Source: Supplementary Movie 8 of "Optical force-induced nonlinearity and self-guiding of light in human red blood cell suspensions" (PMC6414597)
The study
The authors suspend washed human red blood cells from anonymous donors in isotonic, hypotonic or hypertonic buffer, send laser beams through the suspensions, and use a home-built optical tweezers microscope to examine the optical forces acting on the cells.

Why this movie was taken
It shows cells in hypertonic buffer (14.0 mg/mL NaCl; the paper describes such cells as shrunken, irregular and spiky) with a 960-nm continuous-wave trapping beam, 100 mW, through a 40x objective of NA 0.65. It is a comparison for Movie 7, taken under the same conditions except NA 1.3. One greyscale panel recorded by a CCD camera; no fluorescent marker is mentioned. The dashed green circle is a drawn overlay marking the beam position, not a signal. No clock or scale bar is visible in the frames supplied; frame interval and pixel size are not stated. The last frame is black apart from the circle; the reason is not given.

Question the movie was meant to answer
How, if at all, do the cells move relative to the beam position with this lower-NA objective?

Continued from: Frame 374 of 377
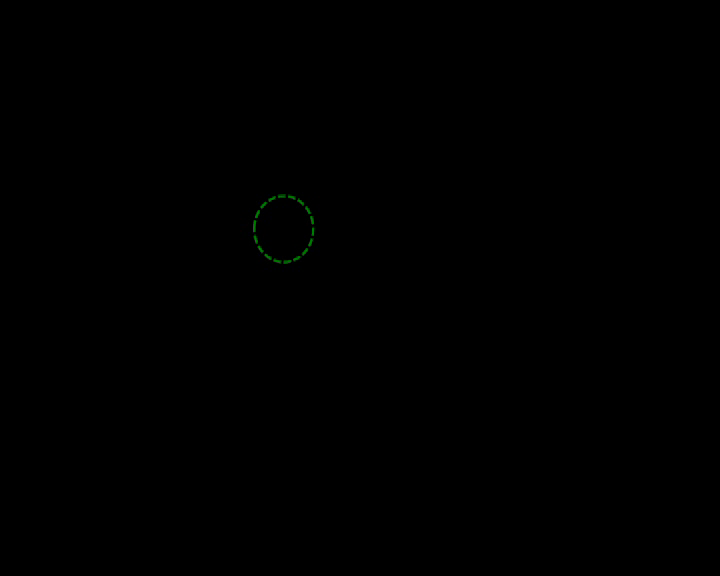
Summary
Shrunken human red cells are passive bags of concentrated haemoglobin, so directed travel needs an outside force. Light gradients can pull them sideways toward a beam, scattering can push them along it, and drag, floor adhesion and neighbours resist. From frames 1 to 24 the cells held their places in a closely spaced layer. From about frame 57, cells on one flank began creeping toward the beam, with a consistent direction by frame 94. Cells beside the beam lost contrast one after another: a border cell by about frame 94, cells below it from about 99 to 141, a bright body just above it by about 258, the bordering flank cell by about 294, and the cell from well above by 337. Others moved up behind them. Between frames 225 and 308 the cell well above moved more than a cell width inward, and by 364 two more cells had almost reached the beam's border. Dark, in-focus cell area beside the responding flank fell by about 40% from frame 206 to the end, while the opposite side hardly changed. Tracked cells across the beam and far away barely moved, excluding whole-field drift. By frame 374 the picture was black, so any relaxation went unseen.

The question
Answered in part. Some cells move slowly toward the beam at this lower NA, by up to about two cell widths over the movie; none is visibly driven sideways away. They do not accumulate at the beam: as they come within about two cell widths of its axis they pale, become rings or bright spots, and disappear, probably by leaving the focal plane. Frames 94, 206, 294 and 337 show this best. The gathering is one-sided, and no cell is traceably held inside the marked area, so lateral attraction is supported but stable trapping is not. In Movie 7, at NA 1.3, spiky cell bodies do reach and overlap the marked position by about frames 80 to 125, and a rounded body stays against it from about 160 to 255; that fits a stronger pull into a tighter focus, but it is one recording each. Weak gradient pull followed by axial pushing remains my preferred cause, with heat-driven inflow a serious alternative. Beam timing is unknown and there is no beam-off control.

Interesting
First, the cell well above the beam started almost four cell widths from its centre, farther than a tight focus normally pulls. A broad, defocused beam or heating could reach that far. Water absorbs appreciably near 960 nm; even at 1064 nm, 100 mW can warm a trap by up to 4 °C (PMC5700206), and laser-heated convection can carry particles toward the spot (PMC7644619). The movement is fairly sure, its cause is not. Tracer beads, temperature mapping and a weakly absorbed wavelength at matched power would test this.

Second, equally close cells responded unequally. The lower neighbour stayed still for more than half the movie and then advanced, and the cell from above sped up as the body ahead of it faded, so vacancies may let cells move. Cells across the beam may adhere more strongly, be packed tighter or lie at another height, or the beam may be asymmetric. The asymmetry is clear, its origin a guess. Moving the beam to the other side, or passivating the floor, would separate these.

Third, several cells beside the beam went from dark to pale or bright and then vanished. A transparent object reverses contrast this way when it crosses focus (PMC3928359), and red cells in a single-beam trap are modelled as confined sideways but only weakly along the beam (PMC13671685), so axial pushing is plausible. Repetition makes random tumbling less likely, but height was not measured. Uncompressed focal stacks with the beam switched on and off would help.

